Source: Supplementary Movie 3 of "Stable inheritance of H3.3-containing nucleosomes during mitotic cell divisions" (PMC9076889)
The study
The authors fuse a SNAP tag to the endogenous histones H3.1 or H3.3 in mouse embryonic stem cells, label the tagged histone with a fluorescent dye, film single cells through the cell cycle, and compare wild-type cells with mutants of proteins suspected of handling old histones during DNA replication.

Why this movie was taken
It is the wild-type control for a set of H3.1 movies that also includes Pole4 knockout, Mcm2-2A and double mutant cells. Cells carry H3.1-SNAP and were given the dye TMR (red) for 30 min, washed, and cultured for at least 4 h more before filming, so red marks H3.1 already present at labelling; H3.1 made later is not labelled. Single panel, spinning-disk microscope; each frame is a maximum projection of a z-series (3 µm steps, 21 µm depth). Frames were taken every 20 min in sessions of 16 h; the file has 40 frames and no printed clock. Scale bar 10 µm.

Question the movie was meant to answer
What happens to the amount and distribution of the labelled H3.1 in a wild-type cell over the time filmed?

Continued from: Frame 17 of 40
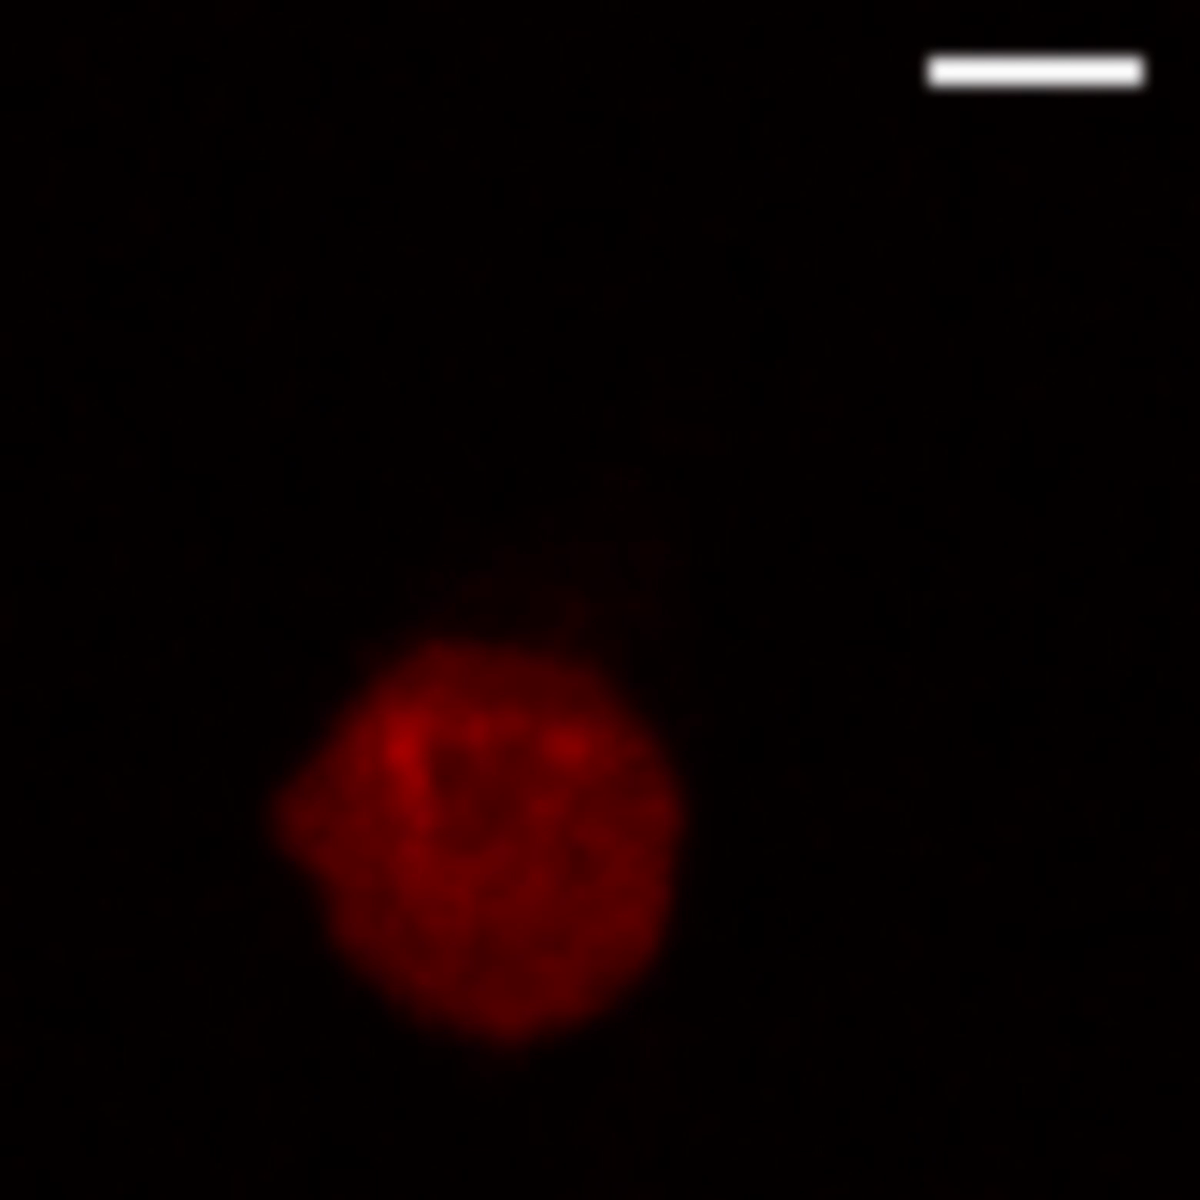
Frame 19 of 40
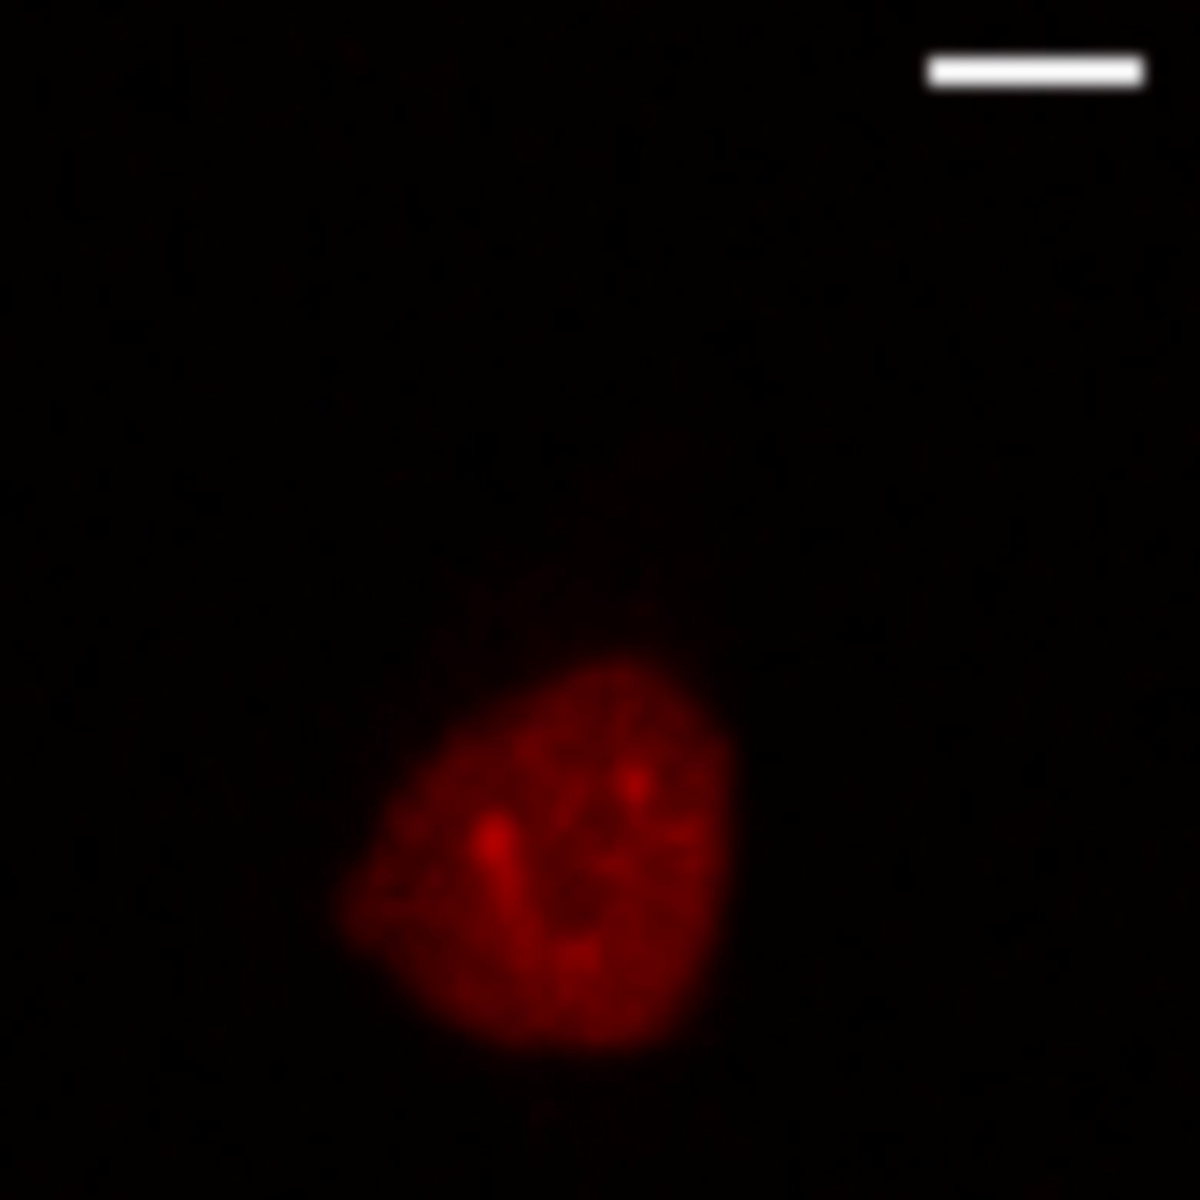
The cell remains in interphase six hours in, and its nucleus is turning as well as drifting. The outline shifted only about 2–3 µm, but the elongated heterochromatin patch moved roughly 6 µm, away from the nuclear edge. The line joining this patch to a second H3.1 focus swung by about 20°, and the nuclear point swung the same way, so part of this is rotation of the whole nucleus. The rest is probably tilting, which brings the nucleolar pocket into clearer view between the patch and two foci. Cytoskeletal motors acting on the nuclear envelope could drive this. Because the point travelled with the nucleus and became blunter, a fixed anchor there now seems less likely.

The same patch can be followed at each step, which supports stable parental H3.1 in heterochromatin. The foci look slightly sharper, but the fine texture stays decondensed, so this is not evidence of mitotic entry. The labelled pool shows no clear further dimming.

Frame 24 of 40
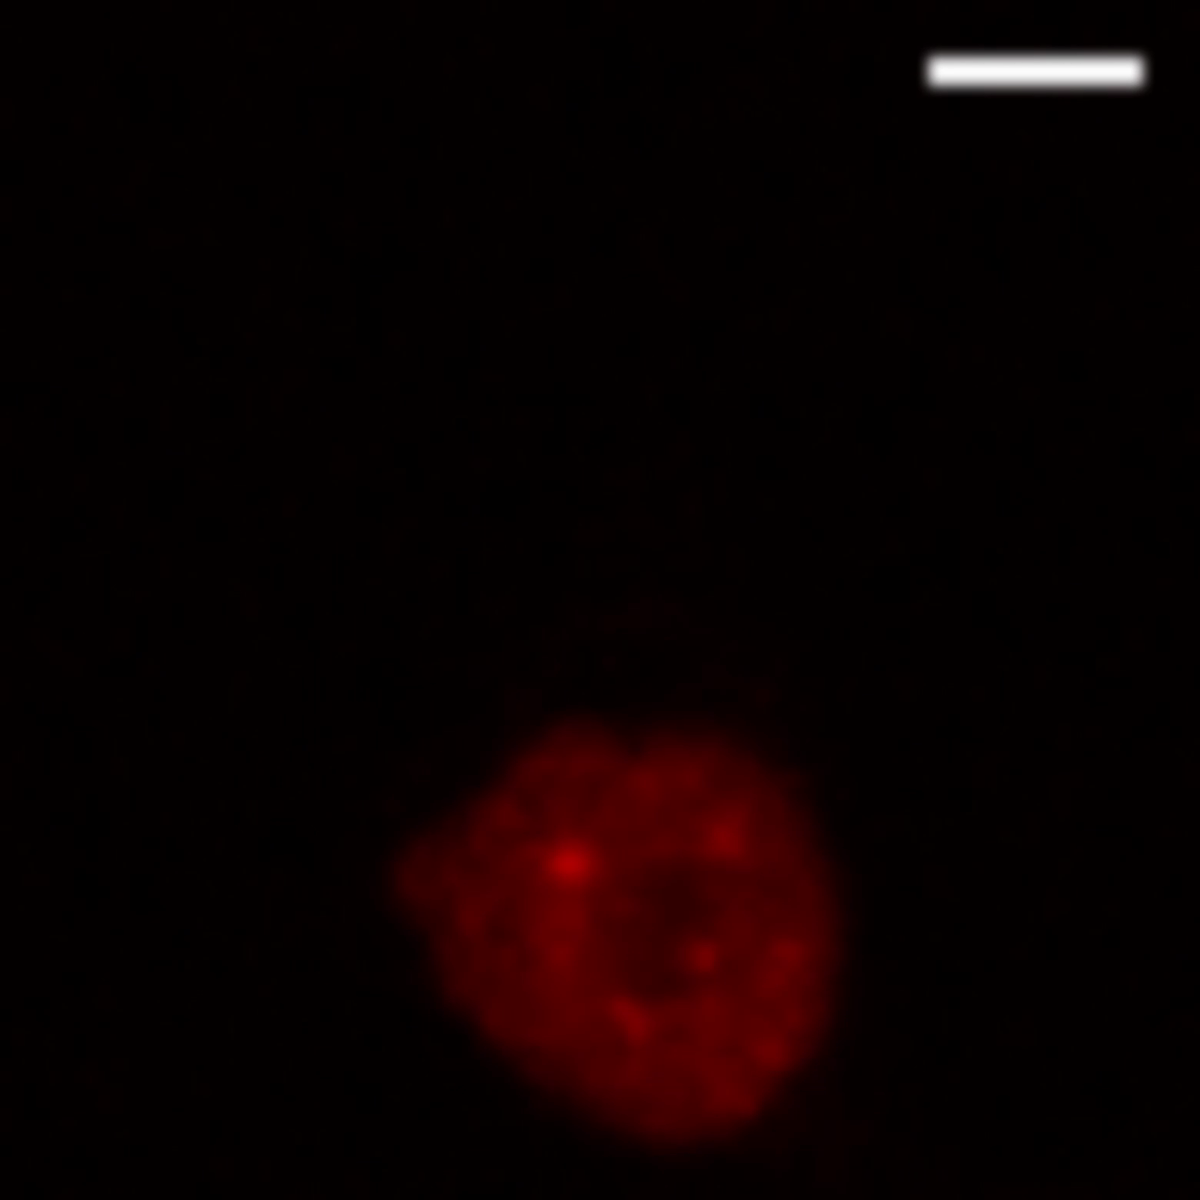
The cell is still in interphase about 7 h 40 min in, and its nucleus has drifted in small steps while largely keeping its internal layout. The main heterochromatin patch and the second H3.1 focus across the nucleolar pocket stay about 7 µm apart and end up turned by only about 10°, after swinging back and forth, so the earlier rotation has mostly subsided. That lasting pair again points to stable parental H3.1 in heterochromatin.

The patch's tail has faded, leaving a compact focus, while more small foci stand out around the pocket and near the nuclear edge. Flattening or tilting could bring them into view; compaction approaching G2 is a guess, since the surrounding chromatin remains diffuse.

The nuclear point persists beside the same patch and ends as a small H3.1-containing knob, more like a local bulge of a soft envelope than a passing pull. The nucleus is now nearly 20 µm across and dimmer between foci, but its summed signal is within 1% of that at six hours although its projected area grew by a fifth. The parental pool is being spread, not lost.

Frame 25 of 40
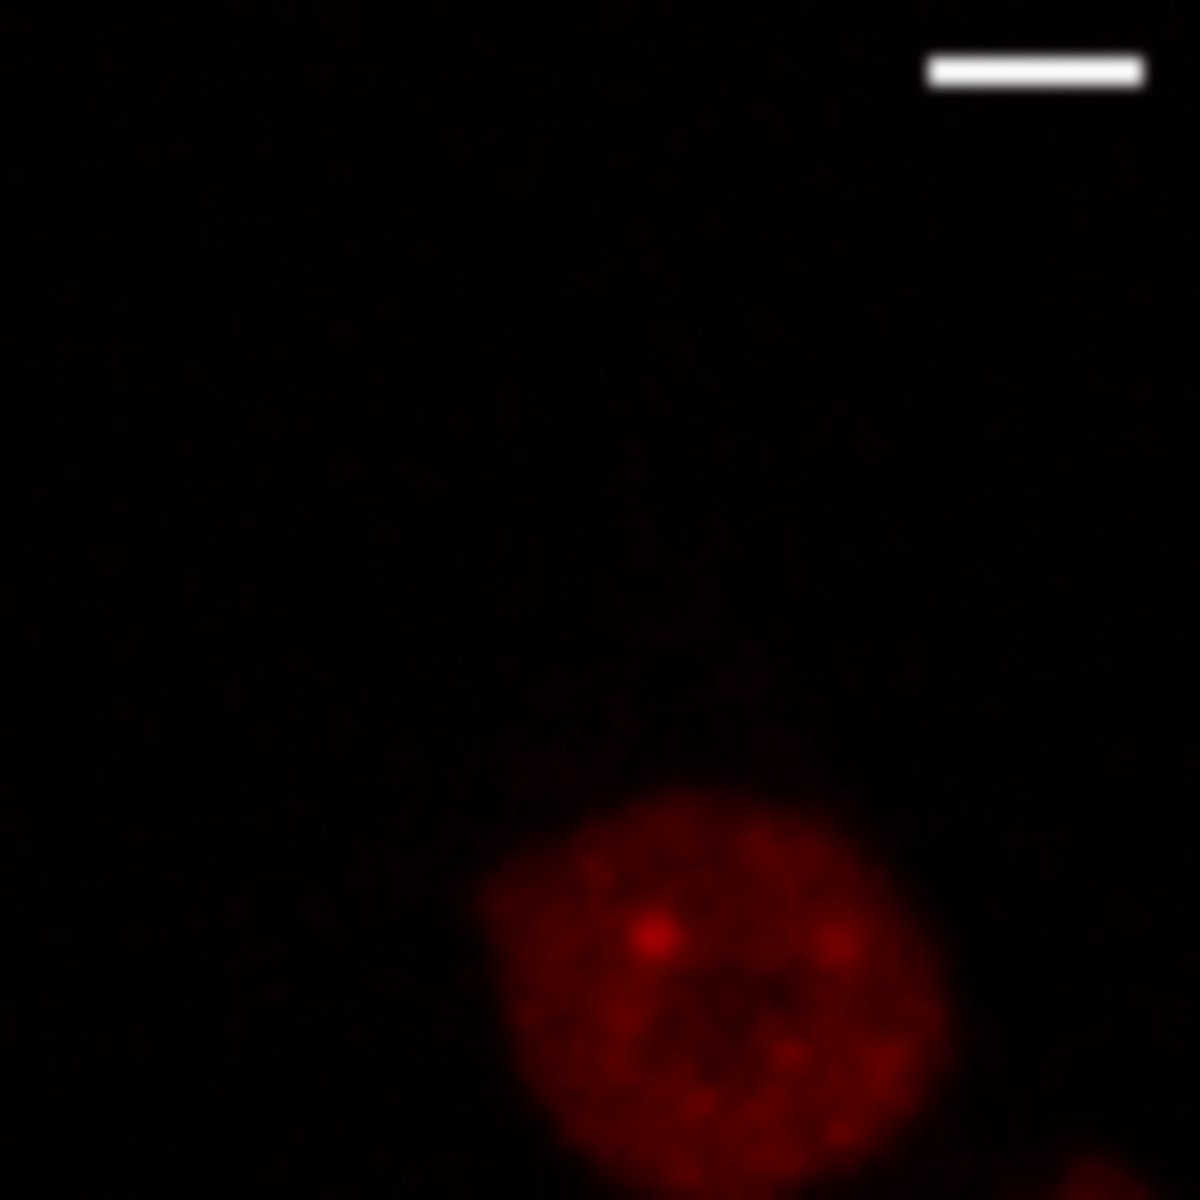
The cell is still in interphase, and its nucleus made one of its larger single steps, about 5–6 µm in 20 minutes, while turning roughly 10° and spreading. Every focus can be matched across the step, so parental H3.1 remains in the same heterochromatin clusters. The paired foci across the nucleolar pocket moved from about 7 to nearly 9 µm apart, whereas the main patch's distance to a focus below the pocket barely changed. The nucleus was therefore probably stretched or flattened along one axis, or tilted.

A small notch on the trailing side smoothed out and the knob merged into a broad corner, so that bulge was less lasting than I suggested.

A second labelled body, probably a neighbouring cell's nucleus, has entered at the field edge. It moved inward as this nucleus moved outward, so common stage drift alone cannot explain the step.

The slight dimming is again spreading: projected area rose while the summed signal fell by only about 1%, even though the nucleus now touches the field edge and may be slightly clipped. The labelled pool is intact within that uncertainty.

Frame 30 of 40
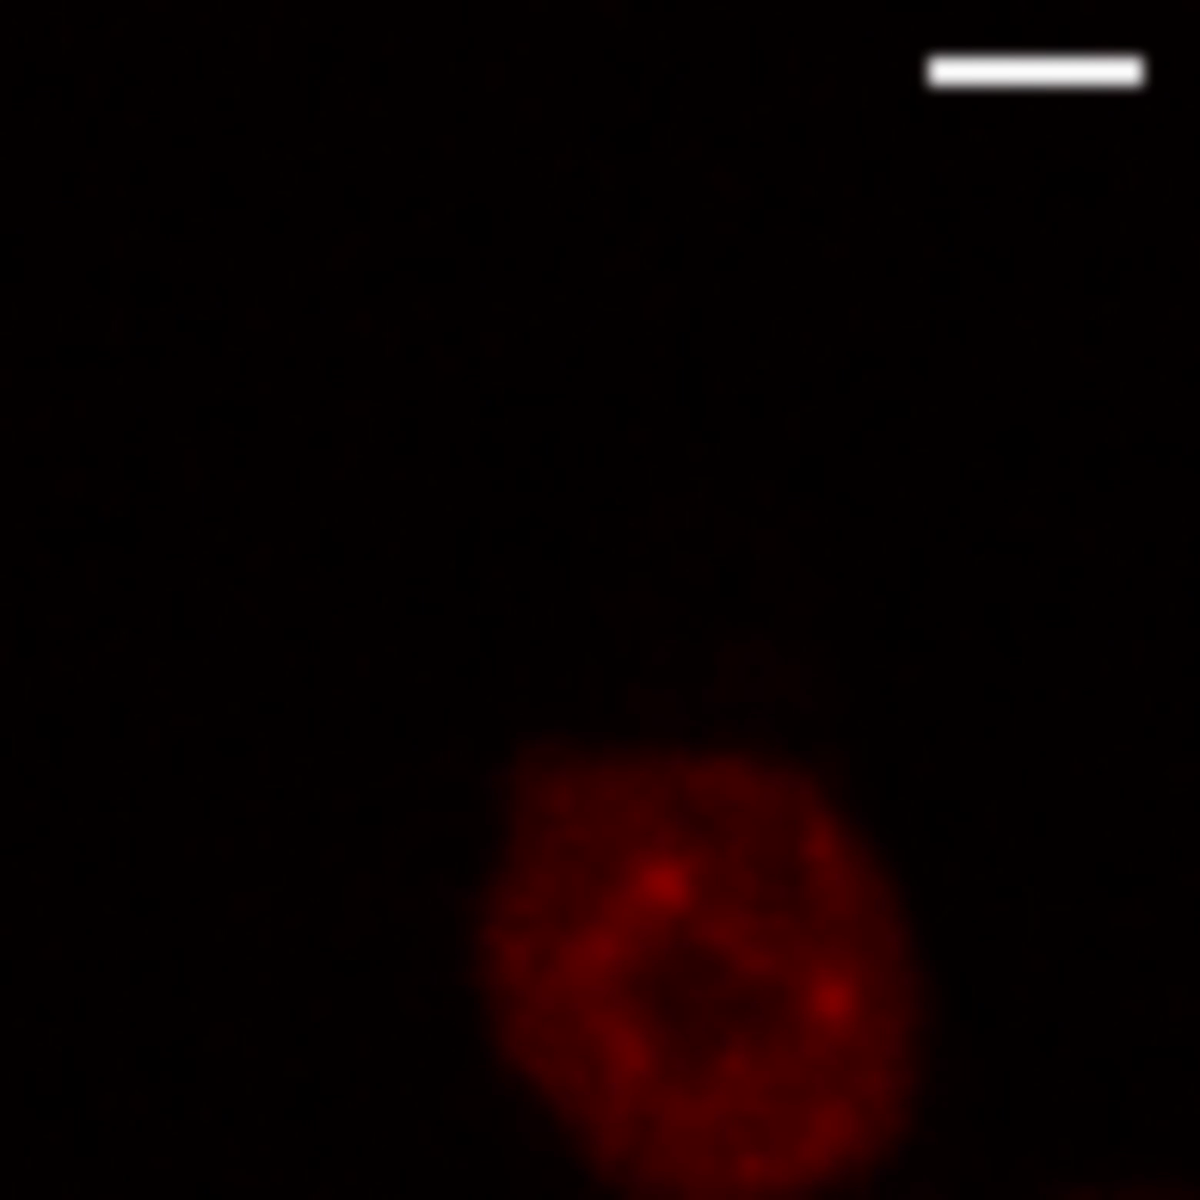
The cell is still in interphase at about 9 h 40 min, and its nucleus has turned by about 30° while barely travelling. Most of the turn took place within about 40 minutes, after a quiet first 20, and it then slowed. The paired heterochromatin foci, the nucleolar pocket and the blunt nuclear corner swung the same way, so the nucleus rotated as a body; the rotation I had called mostly subsided has resumed. Microtubule motors acting on the envelope drive such turning in other cells and probably do here. A notch on the side near the neighbour deepened, then largely smoothed, again showing a soft envelope.

The foci have separated a little further, to about 9.5 µm, consistent with further stretching, flattening or tilt. Both keep their parental H3.1; the first looks dimmer at the end, while the second became more distinct, so focus changes are likelier than selective exchange.

Mouse embryonic stem cells double in about 12–14 h, and in serum most are in S phase at any moment [PMC5658514]. A cell born just before this movie's second frame has therefore probably replicated much of its DNA by now. Across that time the summed labelled H3.1 has stayed within about 2–3% of its early value, as expected if old H3.1 displaced by forks is put back rather than evicted.

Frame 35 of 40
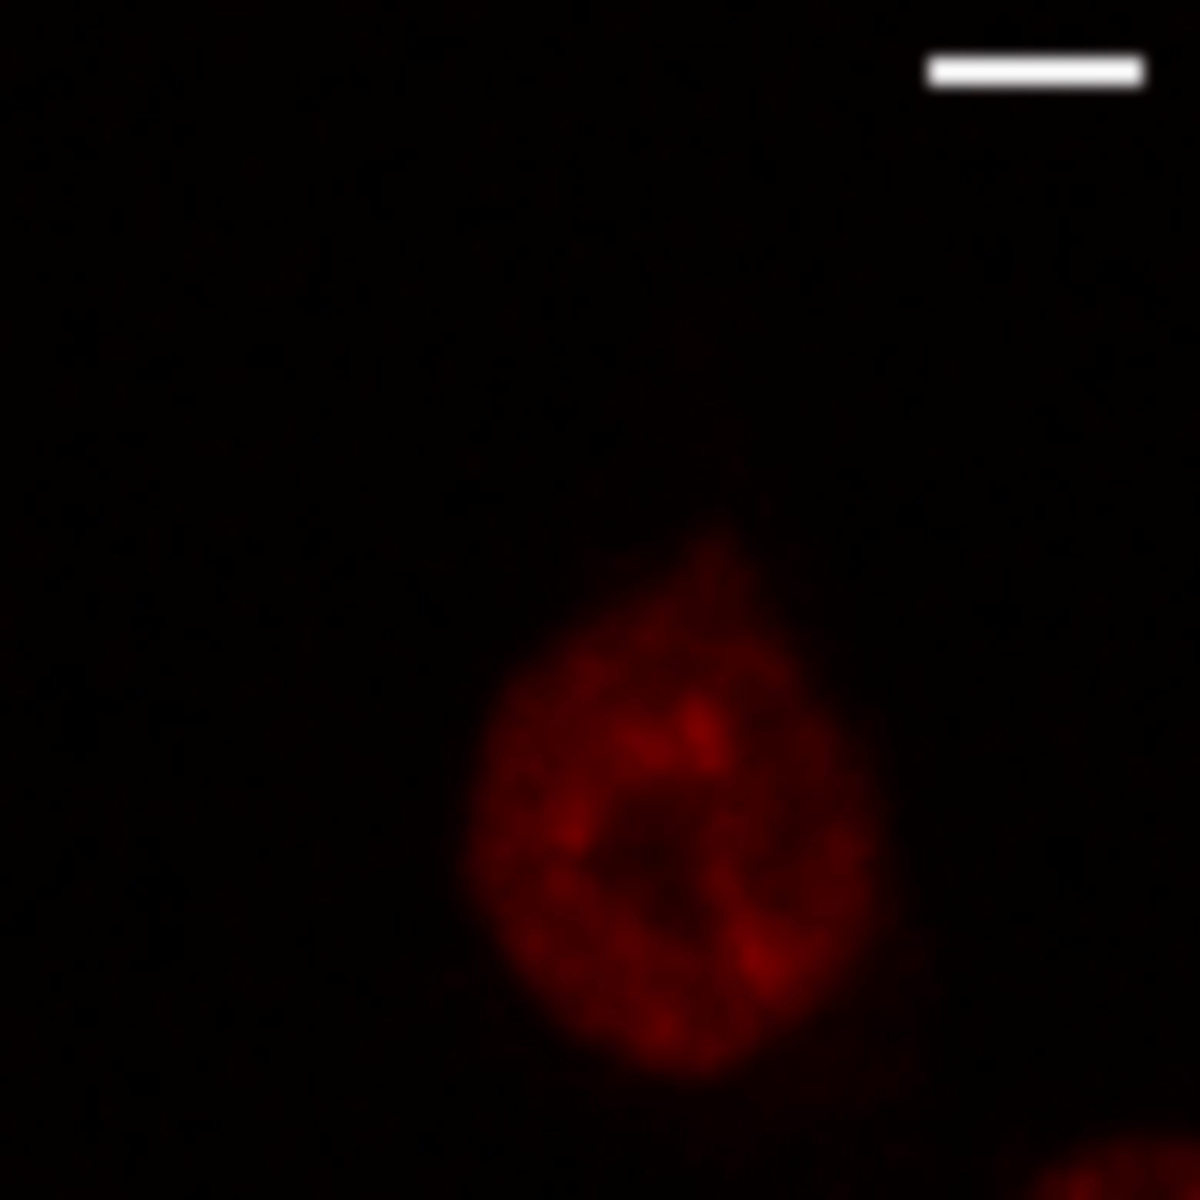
The cell is still in interphase at about 11 h 20 min, and its nucleus has turned by another 40° or so while moving about 7 µm back into the cell. The turn was spread over some 80 minutes and stopped in the last 20. The nucleus advanced, slipped back, then advanced again; the neighbour shared only part of one advance, and cytoplasmic haze now lies behind the nucleus, favouring sliding within the cell.

The nuclear corner turned with the heterochromatin foci, so it is more lasting than I suggested; it sharpened into a beak pointing along the final advance, probably under local cytoskeletal pull.

Parental H3.1 still marks the nucleolar border, and the open pocket and diffuse chromatin argue against prophase. The paired foci, now about 11 µm apart, fit stretching or tilt. Labelled H3.1 briefly brightened as the nucleus became more compact, then dimmed as it lengthened, while the summed signal stayed constant to within about 2%. The brightness changes therefore come from geometry, and the old pool remains whole late in the cycle.

